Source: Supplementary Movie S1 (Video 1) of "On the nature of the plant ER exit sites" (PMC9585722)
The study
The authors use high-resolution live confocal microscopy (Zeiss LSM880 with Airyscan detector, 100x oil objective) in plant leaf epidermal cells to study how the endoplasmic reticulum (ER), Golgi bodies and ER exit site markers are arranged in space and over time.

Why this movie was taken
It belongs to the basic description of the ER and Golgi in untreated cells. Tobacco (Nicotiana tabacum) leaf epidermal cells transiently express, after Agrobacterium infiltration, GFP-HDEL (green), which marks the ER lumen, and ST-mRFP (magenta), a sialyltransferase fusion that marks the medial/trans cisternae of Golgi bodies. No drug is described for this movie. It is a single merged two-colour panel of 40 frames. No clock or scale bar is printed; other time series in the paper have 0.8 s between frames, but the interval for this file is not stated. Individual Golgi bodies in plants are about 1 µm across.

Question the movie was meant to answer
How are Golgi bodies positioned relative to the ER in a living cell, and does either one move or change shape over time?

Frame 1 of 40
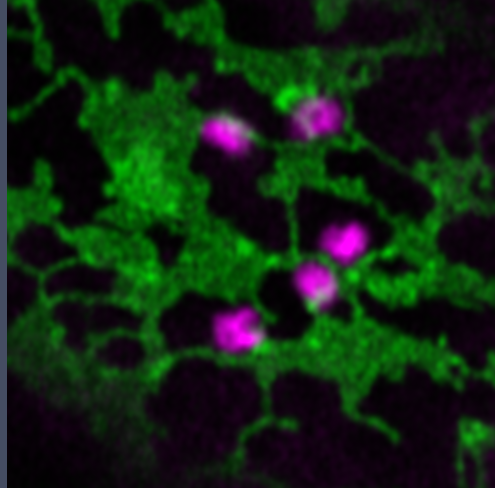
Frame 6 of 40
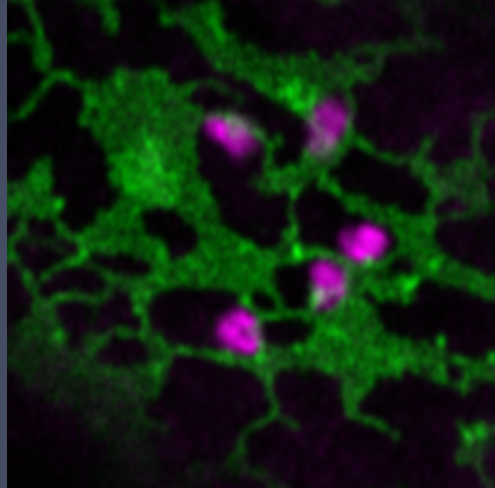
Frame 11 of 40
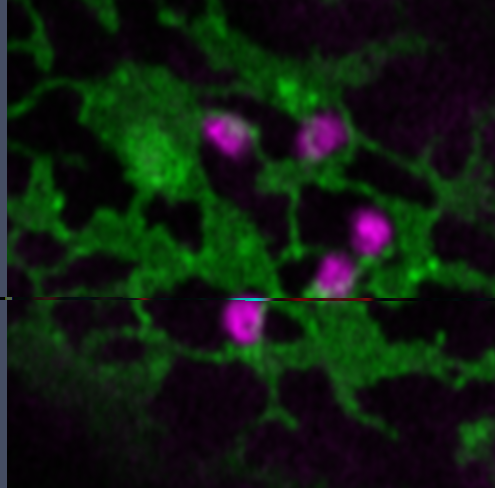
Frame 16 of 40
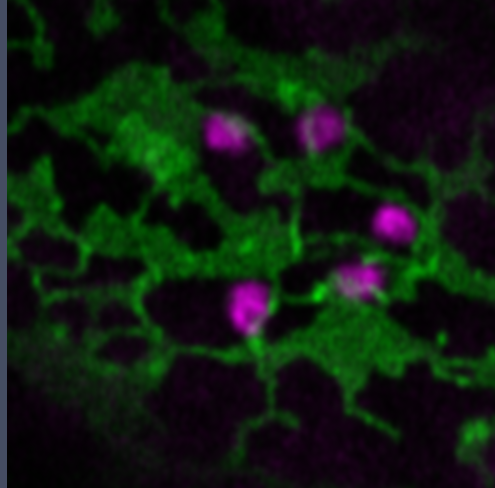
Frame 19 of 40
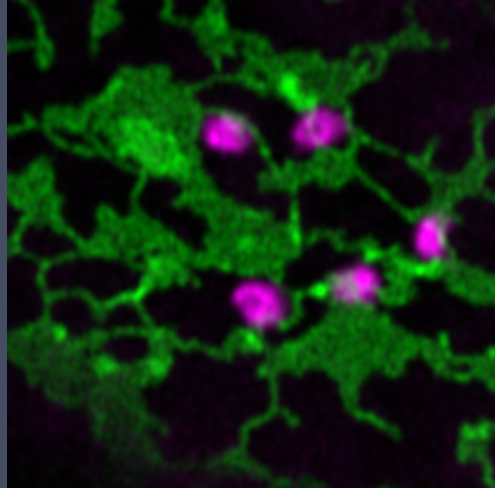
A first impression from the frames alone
GFP-HDEL-dense puncta resolve beside one Golgi body and move with it. Seen: a bright ER patch beside this stack is present from frame 1, becomes several very bright puncta by frames 23-29, clumps against the Golgi flank by about frames 32-33, then stays with it and becomes a row while the stack moves in frames 35-40. No other Golgi body has such a conspicuous cluster. Known: GFP-HDEL reports lumen, so brightness means more lumen in the optical section or more concentrated cargo. Inference: this could be a folded or vesiculated ER subdomain, a local reporter accumulation, or a specialised ER-Golgi interface. The change in overall brightness explains part of the contrast but not the co-movement or rearrangement.

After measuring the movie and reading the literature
Bright ER beads travel with one Golgi body
In one living tobacco leaf cell, a clump of about three or four very bright ER spots beside one of roughly eight Golgi bodies changed shape and moved the same way as that Golgi body during the last eight steps of the movie.

What could not be tested comes first: this file cannot show whether the beads share one lumen, whether they are attached to the Golgi body, or whether they are exit sites. My attempt to measure flow of the nearby ER failed. Everything below rests on 1 of about 8 Golgi bodies in one cell, and one travel event.

Beside the upper-right Golgi body there is a real clump of bright ER. It starts as a patch on a sheet edge, 2.9-3.5 times local ER in frames 1-18. By eye it separates into three lobes in frames 23-29, becomes compact in 32-34 and ends as a column; automatic counts do not confirm the bead number.

Much of the brightening is not biological. Both channels dim and recover together, 4-48% of cluster pixels clip from frame 19, and the sheet blurs around frames 27-32. The rearrangement and travel remain. In frames 32-40 the Golgi body moves about 50 px down and 49 right, the cluster 70 and 44. They agree in downward direction in 7 of 8 steps and oppose in one. A neighbouring Golgi body hardly moves. The cluster swings around the stack, and its edge gap varies from about 1 to 14 px over the movie, so it is not rigidly fixed.

A thin strand over the Golgi body meets the cluster in 8 of 8 viewed frames between 18 and 26, and a strand leaves it in 4 of 4 frames, 33-36; it is not resolved in 28-32. The paper names such strands ERGo tubules. I think this is swollen or folded ER at the end of such a tubule, carried with the stack (about 55%, inference).

Against a special Golgi-linked structure: a fixed patch far from any Golgi body is as bright, this Golgi body has the brightest rim by area in only 8 of 14 sampled frames, and 0 of 2 other movies show a travelling cluster. COPII-bearing puncta gather around Golgi stacks in Arabidopsis, but no such marker is present here, and in this paper those markers label Golgi-like rings.

The paper does not describe the cluster, although Figure 2 shows one bright spot beside a moving Golgi body. Bulges, persistent puncta and ER-Golgi tethering are known. What is left is one new example combining known features.

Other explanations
1. Focus and exposure alone (about 12%). For: both channels recover after frame 16, the sheet blurs in 27-32, and contrast is already about threefold in frames 1-18. Against: neither gives the patch-to-column change or the displacement in frames 32-40. It explains much of the apparent brightening.

2. Specialised exit site with concentrated lumen (about 12%). For: PMC7322076 reports 300-500 nm exit-site puncta around Golgi stacks in ER cavities. Against: here Sec24, Sec16 and Sar1a label Golgi-like discs or rings; no such marker in this movie; only 1 of about 8 Golgi bodies has the cluster.

3. Reporter aggregate or inclusion from transient expression (about 10%). For: round bright beads and a similar patch away from Golgi bodies. Against: it rearranges and seems joined to a strand; bright spots also occur in stable Arabidopsis lines. Expression level untested.

4. Neighbouring ER carried by general ER flow, without attachment to this Golgi body (about 8%). For: ER around it was also remodelling; gap and bearing change; persistent ER puncta are known. Against: 7 of 8 late steps agree in direction. My ER-flow measurement failed, so this is not excluded.

5. Autofluorescent or cytosolic object (about 3%). For: only the green channel is bright. Against: it merges with sheet and strand. Not formally excluded.

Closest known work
Nearest: PMC9585722 (source; opened, read). Same: ER tubules on Golgi bodies, close association, and one bright ER spot beside a moving Golgi body in Figure 2. Differs: no multi-bead cluster described.

PMC7322076 (opened, passages). Same: puncta around a Golgi stack in an ER cavity, moving with it. Differs: exit-site proteins in Arabidopsis, in rings; passages read do not report HDEL enriched there.

PMC6395764 (opened, passages). Same: GFP-HDEL in tobacco shows bulges about every 1 um along tubules, persistent puncta and luminal flecks in sheets. Differs: no Golgi-coupled cluster in passages read.

PMC4033215 (opened, passages). Same: persistent GFP-HDEL puncta below 0.3 um2 in tobacco; cites tweezer work in which a trapped Golgi body remodels the ER. Differs: those puncta are static.

PMC5853478 (opened, passages). Same: ER-Golgi tethering tested by trapping. Differs: no bright beads in passages read.

PMC13193348 (opened, passages). Same: dense tubule nets at cisternal edges. Differs: caused by Lunapark over-expression.

Left as new: one example of several beads that rearrange and travel in step with one Golgi body. The search covered openly licensed papers only.

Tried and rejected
Automatic bead counting failed on clipped pixels (0-4, often 0), so bead numbers are by eye. Bead width at the frame 36 cluster centroid was 10.8-22 px by direction, not a clean single bead. ER-flow registration above the cluster mostly returned zero with a 27.5 px outlier at frame 32, so flow relative to the ER is unmeasured. The global 'near Golgi' bright area gave 0 px in frames 8 and 16 and mixed in other ER in frames 38-39; replaced by local tracking. Local tracking in frames 37-40 may miss lower beads. The step correlation of 0.79 uses only 8 steps, two axes each. The claim that no other Golgi body has comparable bright ER was narrowed: by rim area it holds in 8 of 14 sampled frames. My first draft gave 4 of 5 for frames 22-34; the output shows 5 of 5, and 6 of 7 for frames 22-40.

